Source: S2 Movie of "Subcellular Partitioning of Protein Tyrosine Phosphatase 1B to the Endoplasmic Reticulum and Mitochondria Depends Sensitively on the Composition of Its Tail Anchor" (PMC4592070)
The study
The authors use light and electron microscopy in mammalian cells and yeast to ask where PTP1B sits in the cell, how its short C-terminal tail anchor targets it to membranes, and where it meets a substrate, the EGF receptor ErbB1.

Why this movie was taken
It follows the ErbB1-PTP1B interaction in live COS-7 cells by confocal fluorescence lifetime imaging (FLIM). Cells express ErbB1-mCitrine (donor), mCherry-PTP1B D/A (acceptor; a D181A substrate-trapping mutant) and the mitochondrial marker Tom20-mTagBFP. They were starved overnight, then given EGF (100 ng/mL). Only donor data are shown: colour codes the FRET fraction α (share of donors undergoing FRET), brightness is weighted by donor counts. No colour bar, clock or scale bar is visible in the frames supplied, and the text does not say which colours mean high α. Single panel; 8 frames, each covering 2 min: the first is -2 to 0 min before EGF, the last 12 to 14 min after.

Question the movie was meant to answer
Does the ErbB1-PTP1B FRET signal differ between cell regions or over the recording, and if so where and when?

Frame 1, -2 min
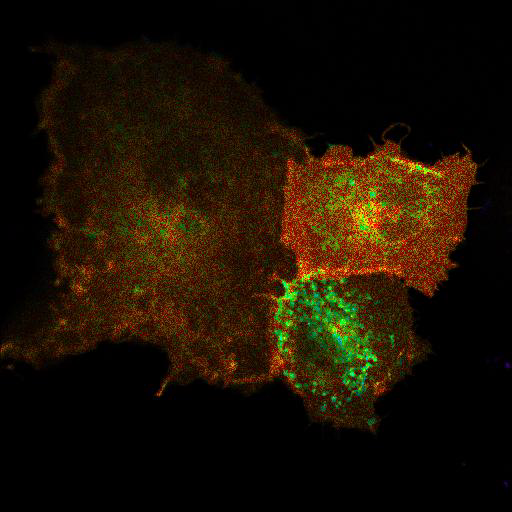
ErbB1 is a receptor tyrosine kinase of the plasma membrane: EGF makes it dimerise, phosphorylate its own cytoplasmic tail and enter endosomes. PTP1B is known to sit mainly on the ER, tail-anchored with its catalytic domain in the cytosol, so it can reach receptors only where the ER comes close to the membranes carrying them. The D181A mutant binds phosphotyrosine but barely hydrolyses it, so complexes last long enough to give FRET. The experiment asks where these complexes form and whether EGF adds more.

These starved cells have not yet received EGF, but α is already uneven. In the two larger cells, ErbB1 lies across the surface and in ruffled edges and filopodia, mostly with one α value. The smallest cell carries many intracellular puncta, probably endosomes or other vesicles, with a clearly different α, and the larger cell above it has weaker patches of this kind, a perinuclear cluster and a stretch of its free edge. If the predominant surface value is low α, as seems likely, PTP1B already traps internal receptors, perhaps through basal phosphorylation raised by overexpression. Differences between cells may simply reflect acceptor level, which is not shown, and dim regions give noisy α.

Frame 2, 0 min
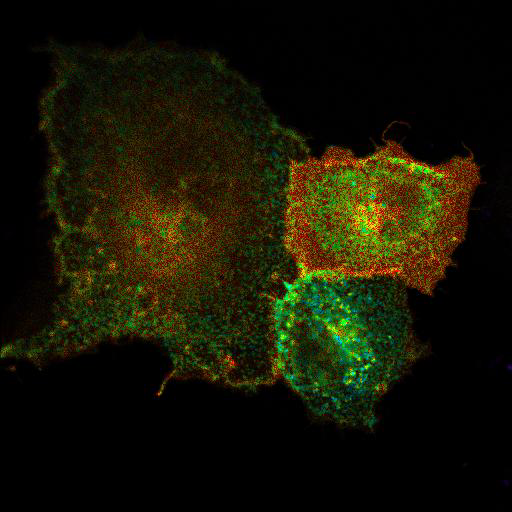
EGF has been present for up to 2 min, and ErbB1 is probably being phosphorylated and caught by the PTP1B trap across much of the cell periphery. In the largest cell, α shifts along the margins, thin peripheral cytoplasm and long process toward the value the internal puncta had before EGF, while the centre changes little. The smallest cell responds fastest: its thin cytoplasm almost reaches that value, and many of its puncta shift beyond it, so receptors already inside are also being trapped more. Because EGF should increase trapping, this direction supports reading the earlier surface value as low α.

The grainy peripheral pattern could be ER touching the plasma membrane or receptors in newly formed endosomes; this image cannot separate them. The barely changed central donor may include newly made receptor in the Golgi, which EGF cannot reach, and a small group beside the smallest cell's nucleus also stays near its old value.

The third cell responds within the same 2 min, but less and mostly inside its margin; its outer rim and filopodia keep the old value. It carries the most donor, so the same amount of trap would occupy a smaller fraction of its receptors; scarce ER in the rim or low acceptor could add to this.

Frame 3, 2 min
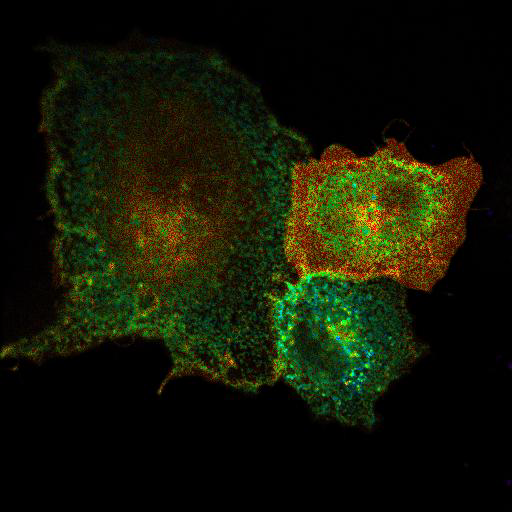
PTP1B trapping of ErbB1 appears to spread inward in the largest cell 2 to 4 min after EGF. The shifted α now fills a broader band beneath its margins and more of the cytoplasm toward its long process, including the ruffled side that lagged in the first 2 min, while the donor-rich centre stays close to its old value. Activated receptors are probably meeting more ER, either beneath the membrane or as endosomes carry them inward; single vesicles cannot be followed at this interval.

The smallest cell's thin cytoplasm shifts further, and its puncta as a group move beyond their pre-EGF α, so trapping rises on internal and surface membranes together.

The third cell's interior adds only a little to the step it made in the first 2 min. Its spiky free edge has become smoother and broader, probably through EGF-driven, Rac-dependent lamellipodia, so it senses EGF. Yet this flat rim keeps the presumed low α. Scarce ER there would explain this, though low acceptor or abundant receptor could too. A ring clearer in the largest cell's cytoplasm may be a macropinosome or ruffle.

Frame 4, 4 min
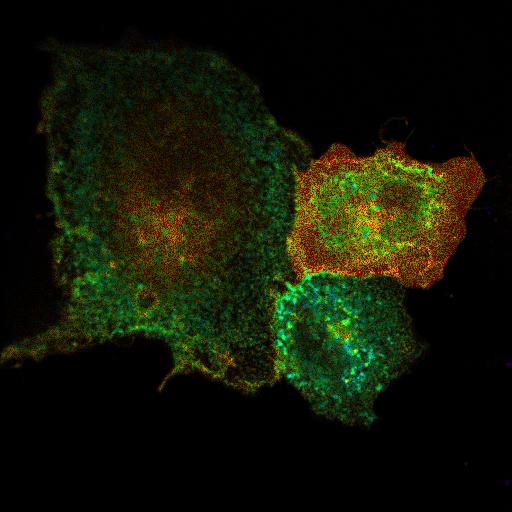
The ErbB1-PTP1B interaction is now changing more slowly: most of the α shift came within the first 2 to 4 min of EGF, and this interval largely keeps that pattern. Receptor phosphorylation is probably near a steady level, with the trapping mutant holding on to the phosphotyrosines it reaches. The largest cell keeps its shifted periphery, and the inward spread has nearly stopped around its donor-rich centre. ER is normally dense near the nucleus, so the centre more likely lacks phosphorylated ErbB1 than PTP1B, as expected if much of that pool is newly made receptor.

The smallest cell shows clearer shifted puncta along its border with the largest cell and a few in its thin cytoplasm, consistent with trapped receptor gathering in endosomes, though membrane clusters would look similar.

The third cell's interior gains nothing obvious, and its flat rim stays at the presumed low α while its edge continues to remodel. The largest cell's ring is smaller and fainter, as a closing ruffle or shrinking macropinosome would be.

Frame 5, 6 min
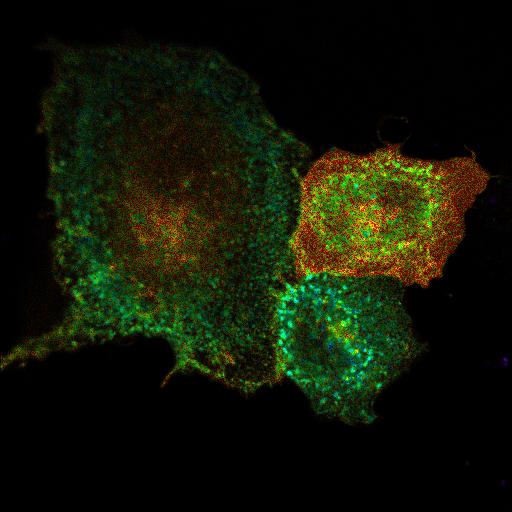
ErbB1 caught by the PTP1B trap looks increasingly vesicular 6 to 8 min after EGF, as expected if activated receptors are collecting in endosomes, where ER contacts could let PTP1B reach them. In the smallest cell, shifted puncta stand out more separately along the border with the largest cell and in the thin cytoplasm. The largest cell's shifted cytoplasm near its long process becomes more granular, and its margins keep gaining α, so trapping is still slowly building there. Its donor-rich centre stays close to its old α, and its ring has faded, which fits a ruffle or macropinosome that closed or shrank.

Receptor is also leaving the surface where the third and smallest cells touch: the bright donor line along that contact has faded almost to the level of the cytoplasm behind it. Endocytosis of activated receptor would do this, though loosening of the contact could contribute, since the third cell is also drawing away from the largest cell and leaving a dim gap.

Inside the third cell the receptor becomes slightly more punctate without a further overall shift in α, and its flat rim remains the lowest-α region. Its lobes on the free side have drawn back, leaving a straighter edge, so the early EGF-driven spreading is probably subsiding there.

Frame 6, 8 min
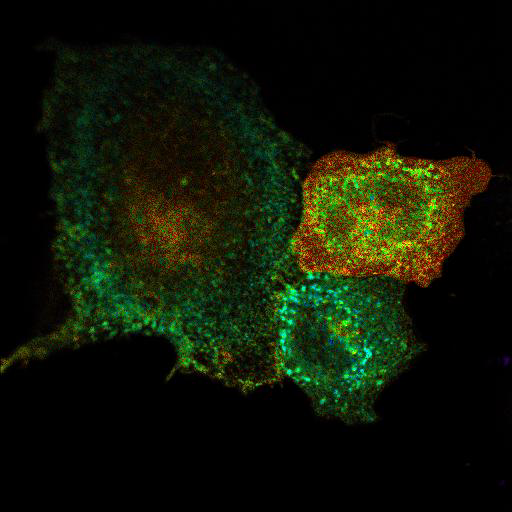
The ErbB1-PTP1B interaction is close to a plateau in the two smaller cells at 8 to 10 min but still building in the largest one. The largest cell's margins move further toward high α and the low-α zone around its donor-rich centre narrows again, so trapped receptor is probably still advancing inward, with more receptors meeting ER as endosomes form. Its long process keeps the intermediate α it acquired soon after EGF, showing that the trap reaches even this thin extension early, though less fully than the cell body.

In the smallest cell, strongly shifted puncta gather into a brighter, partly merged patch beside the nucleus, while those along the border with the largest cell persist. Endosomes clustering or fusing as they move inward would do this, carrying trapped receptor with them, though single vesicles cannot be tracked. A small group next to the nucleus keeps lower α, possibly receptor in the Golgi.

The third cell keeps its contrast between spotted interior and low-α rim. The donor line along its contact with the smallest cell no longer stands out from its cytoplasm, so surface receptor there is probably being depleted. One outer corner has rounded into a small lobe, so edge remodelling has not stopped.

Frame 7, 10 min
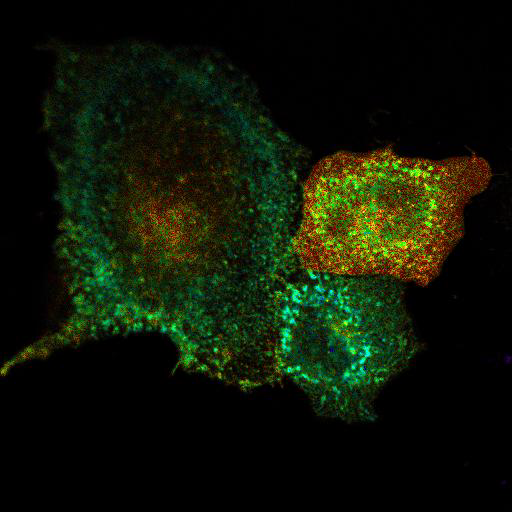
Trapped ErbB1 is being concentrated into larger, more prominent structures at 10 to 12 min, and the shift in α is reaching the perinuclear pools. In the smallest cell, shifted puncta look brighter and outline much of the dark nuclear area. Endosomes that fuse or cluster around the nucleus would do this, and their persistent shift suggests that PTP1B, probably on nearby ER, still reaches the receptor there. The lower-α group beside the nucleus is less distinct.

The largest cell's donor-rich centre, nearly constant until now, begins to move toward higher α, and its low-α zone contracts by about a fifth. Trapped receptor arriving from the periphery would do this; loss of unbound donor from the centre would too. The third cell's perinuclear patch drifts the same way, while its flat rim barely changes, which argues against a uniform drift of the measurement.

The third cell's interior spots also become coarser and more distinct, especially on the side facing the largest cell, but keep an intermediate α. Delivery to endosomes can therefore proceed with modest trapping, as limited acceptor or abundant receptor would allow. Its outline barely changes, so edge remodelling has slowed.

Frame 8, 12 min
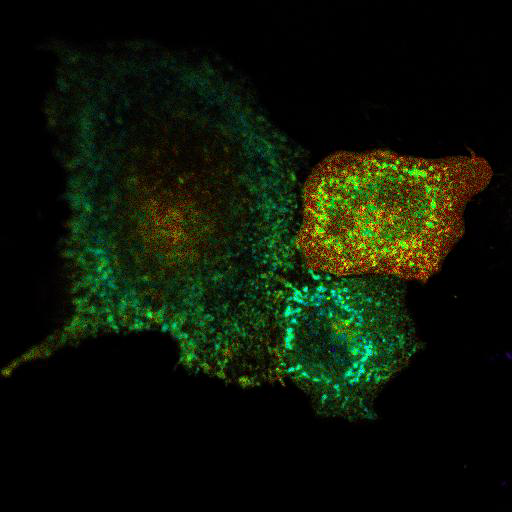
ErbB1 trapping by PTP1B is highest at the end of the recording, while the receptor keeps redistributing. In the smallest cell, strongly shifted puncta form more continuous clumps around the nuclear area. Those facing the largest cell sit slightly farther inward, as clustering or fusing endosomes would; only a remnant of the lower-α group beside the nucleus is left.

The largest cell's centre shifts further toward higher α, though it remains well below the periphery, as if trapped receptor were still arriving there. Its donor signal falls at the centre as well as along the margins, so selective loss of unbound donor or a change of focus could contribute. The side away from the other cells draws inward and the retraction fibre has nearly gone, so this cell is contracting. The third cell keeps intermediate-α spots inside a low-α rim, separated by a dim gap from the largest cell.

Overall, α differed between regions before EGF, took its largest steps in the first 4 min, first at the periphery, then kept climbing slowly in the largest cell as receptor became vesicular and the shift reached inward. That fits ER-bound PTP1B meeting ErbB1 at the cell periphery and on endosomes, although calling the shift "higher α" remains an inference.

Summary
EGF activates ErbB1 at the cell surface, where it phosphorylates its own tail. PTP1B is known to be tail-anchored mainly in the ER, so it reaches ErbB1 where ER approaches receptor-bearing membranes, and D181A prolongs these complexes. Before EGF (-2 to 0 min), most surface ErbB1 showed presumed low α, while puncta in the smallest cell were already shifted. Within 2 min of EGF, α shifted in the smallest cell's thin cytoplasm, along the largest cell's periphery and in the third cell's interior; by 2 to 4 min a broad band of the largest cell had followed. The two smaller cells then nearly levelled off, but α kept climbing in the largest cell to the end, its low-α zone shrank inward, and its donor-rich centre began to shift after 10 min. Meanwhile receptor became steadily more punctate, the bright receptor line between the third and smallest cells faded by 6 to 8 min, and clumps formed around the smallest cell's nuclear area, as expected if endosomes carry trapped ErbB1 inward. The third cell changed least: intermediate-α spots grew coarser inside a low-α rim, while its ruffled edge smoothed and its side facing the largest cell drew back.

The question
Yes: α differs between regions and changes after EGF. The -2 min frame shows shifted puncta against a largely unshifted surface. The 0 and 2 min frames show the largest changes: most of the smallest and third cells' response is already present in the first, and the largest cell's periphery takes similar steps in both. The 4 to 12 min frames show a slower, continuing rise that spreads inward in the largest cell as receptor becomes vesicular; its centre stays lower than its periphery but shifts in the last two frames, and the third cell's rim remains low throughout. The movie answers where and when α changes clearly, but its biological meaning only partly. Without a colour bar, "higher α" is inferred and step sizes are not calibrated; without acceptor or compartment images, ER contacts and endosomes cannot be identified. Only three cells, differing in response, are shown, with no mock-stimulated control.

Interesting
1. Shifted puncta in the smallest cell precede EGF. In other unstimulated COS-7 cells with the same pair, the interaction was seen only around the nucleus, largely overlapping recycling endosomes, where PTP1B is thought to remove spontaneous phosphorylation (PMC4716840). The puncta here may be the same recycling pool. I am confident of the pattern, not the cause. An ErbB1 kinase inhibitor before imaging, with Rab11 and lysosome markers, would test this.

2. The third cell keeps a sharp low-α rim around its spotted interior, although its edge remodels after EGF. ER may be excluded from the flat rim. This cell also has the brightest donor, so its receptors may simply outnumber the trap, and low acceptor could add to this. In other COS-7 cells, ER-anchored PTP1B reached surface substrates mainly at cell-cell contacts (PMC3360045), which a free rim lacks. The boundary is clear, its cause uncertain. Imaging mCherry-PTP1B and an ER marker, then staining phosphorylated ErbB1, would separate these.

3. The donor-rich perinuclear pools of the largest and third cells shift toward higher α mainly in the last two or three frames, long after the periphery, while the third cell's rim hardly moves. Trapped receptor may be arriving from the periphery, or unbound donor may be lost from the centre. I am confident of the late shift in the largest cell, less so of its cause, because its central donor also dims and its edge retracts. A Golgi marker, a recycling-endosome marker and mock-stimulated cells would test it.

